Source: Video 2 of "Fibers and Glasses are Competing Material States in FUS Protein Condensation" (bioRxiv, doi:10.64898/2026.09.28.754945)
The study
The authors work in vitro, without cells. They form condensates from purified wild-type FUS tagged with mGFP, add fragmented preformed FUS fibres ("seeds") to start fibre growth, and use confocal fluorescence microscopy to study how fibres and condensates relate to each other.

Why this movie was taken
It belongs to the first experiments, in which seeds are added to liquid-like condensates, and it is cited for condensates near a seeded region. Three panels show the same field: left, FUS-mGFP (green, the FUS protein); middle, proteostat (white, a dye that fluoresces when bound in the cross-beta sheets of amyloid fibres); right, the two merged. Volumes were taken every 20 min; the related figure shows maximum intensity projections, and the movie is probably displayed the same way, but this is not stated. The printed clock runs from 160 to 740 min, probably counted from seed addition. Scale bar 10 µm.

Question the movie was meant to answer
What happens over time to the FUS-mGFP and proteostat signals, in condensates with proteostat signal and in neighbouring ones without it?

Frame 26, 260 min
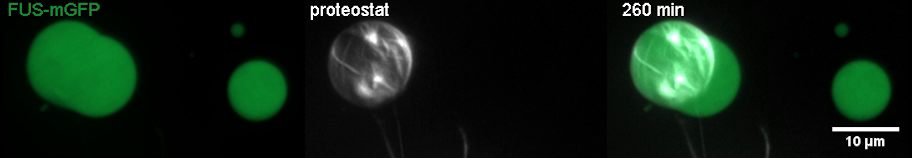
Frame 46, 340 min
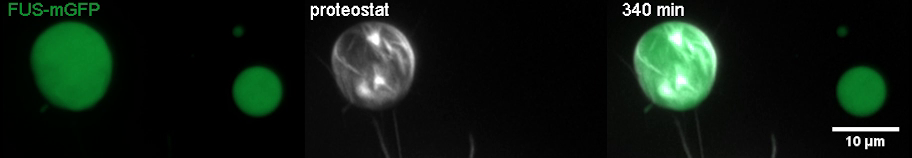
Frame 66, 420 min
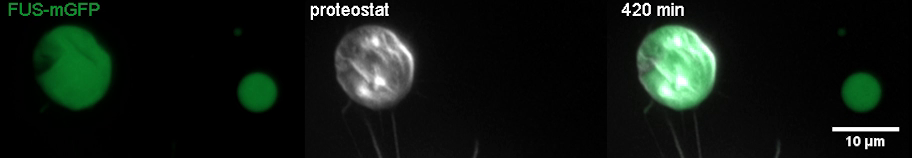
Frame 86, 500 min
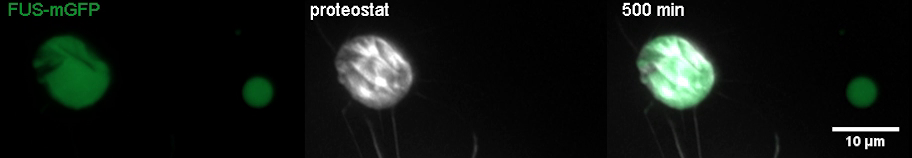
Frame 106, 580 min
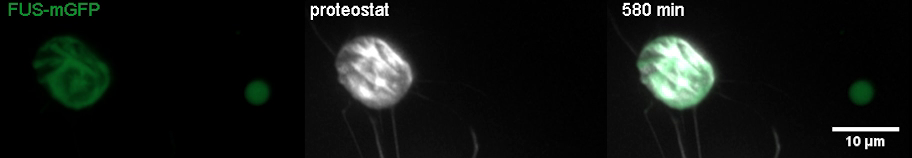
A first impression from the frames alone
The FUS-mGFP budget does not visibly close: droplets and host lose signal without an equally bright recipient. Seen: the host takes in a large droplet, the separate neighbour loses almost all its volume, and the host itself shrinks, yet its strands end dimmer in FUS-mGFP than the original liquid. Proteostat summed over the host rose only about 2% from 420 to 500 min (Note 5). Inference: the main sink may lie outside the field, for example among the fibres entering from the margin; or fibres may under-incorporate or dim the tagged protein; or bleaching dominates. If the host is itself drained by fibres elsewhere, its hollowing is not only self-consumption.

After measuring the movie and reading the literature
Protein leaves droplets; fluorescence loss is partly global dimming
In this one field the green FUS signal falls far more than any visible recipient gains, but a separate fibre-free droplet fades about as much as the brightest fibre strands, so part of the gap is general fading, and the remaining volume loss fits the paper's own account of droplets feeding fibres through the surrounding solution.

The first reader noticed that green FUS signal disappears from droplets without an equally bright recipient. The gap is real in the displayed movie, in one field with one host. Its cause cannot be settled here: there is no unseeded control movie, no raw or sum projection and no wider view of this field.

Between 160 and 740 min the summed FUS-mGFP falls 91%. Two things are mixed in that number. One is intensity. The only large fibre-free neighbour that persists fades in its core from 140 to 48, and the host's brightest strands fade from 141 to 58. From 260 min on, the strands are at or above the neighbour at 25 of 25 time points. In Movie 6, 9 of 9 completely tracked unseeded droplets fade too, to 0.65-0.72 of their start. Bleaching is the simplest cause, but untested. Some measurements go the other way: the host's median falls to 0.71-0.80 of the neighbour after 560 min, and fibre-positive pixels end with lower median GFP than liquid in 3 of 3 wide-field movies. Gaps and thin fibres could explain this; reduced mGFP in fibres is not excluded.

The other is volume. Condensate volume, assuming spheres, falls from 2163 to about 531 um3. The visible fibres outside the host carry about 2.4% of its proteostat. Host proteostat rises 80% overall; the quoted 2% plateau depends on the mask. From 340 to 520 min the surfaces of host and neighbour recede at 0.0075 and 0.0087 um/min, as if both drained into depleted surroundings. The likeness ends near 540 min, when the host stops at about 5.1 um while the neighbour shrinks on, and the liquid left inside the host breaks up (frames 93-108).

That the host is drained by fibres elsewhere is plausible, but it is already the source paper's argument. Fig. 2g shows seeded and unseeded condensates losing the same fraction of volume against a control that does not shrink; Fig. 2h assigns about 96% of the loss to condensates without seeds. Fig. 1e-g plots falling GFP area, rising proteostat and this neighbour's radius. For hnRNPA1, fibrils are said to recruit from the dilute phase or dissolving droplets.

The text I read has no intensity budget or bleach correction. What is left as new is a caution about display intensity, so I rate the interest low.

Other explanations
1. All loss is bleaching. For: shared dimming. Against: radii shrink (half-maximum of each droplet's own brightness), and Fig. 2g's control keeps its volume. As sole cause 0.03.

2. Fibres under-incorporate or quench mGFP. For: external fibres have less GFP per proteostat than the host centre (0.029 vs 0.213 at 740 min), and median GFP in fibre-positive pixels ends below unseeded liquid in 3 of 3 wide-field movies. Against: clipping hits thin fibres hardest, the host may retain non-fibre protein, external and host ratios fall together (0.124 to 0.029; 1.36 to 0.21), bright strands match the liquid, and fibres are GFP-positive in Movie 3 and Fig. 2a,b. A moderate effect is not excluded. As main cause 0.12.

3. Local compaction, so the budget closes in the host. For: host proteostat +80%. Against: final envelope about a quarter of the initial volume with strands 1.0-1.2x the liquid. Projection hides sub-resolution density. 0.12.

4. Focus or illumination change. Seen in Movie 5: both channels jump together at 640-660 min (GFP 70 to 115, proteostat 15.4 to 23.1). In Movie 2 the host 95th percentile steps from 102 to 88 at 540-560 min while the neighbour goes only 83 to 80, so that step is local. As main cause in Movie 2 0.05.

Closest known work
Nearest: the source preprint (opened): same field, same loss of condensed phase, dilute-phase route, drained hosts. Left as new: only that bright strands and a fibre-free droplet dim alike in this field, a measurement caution.
PMC10533390, hnRNPA1 LCD (passages read): says fibrils can grow by recruiting monomers from the dilute phase or from dissolution of smaller droplets. Same mechanism; different protein, no GFP budget in the passages read.
PMC13452493, review (passages read): interfacial fibrils, possibly fed from the dilute phase; FUS shells with a liquid interior.
Not opened, abstract openings only: PMC10431715 (alpha-synuclein condensates fuel fibrils), PMC10183042 (FUS fibrillation below the LLPS concentration), PMC13266287 (tags and aggregation). Leads, not tests.

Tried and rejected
Raw GFP sums as a mass budget: rejected (projection, clipped black point, dimming). Fitting a bleaching rate: rejected (offset clipping, late partial-volume effects). Movie 7 as bleaching reference: rejected, display pinned near 146. Movie 5 intensities as reference: rejected after the jump in both channels at 640-660 min. Movie 6 tracks that were incomplete or leaked into background or hosts: not counted. Proteostat in a mask shrinking with the host: reported but not used for the trend. External-fibre GFP/proteostat: not trusted as evidence of exclusion.

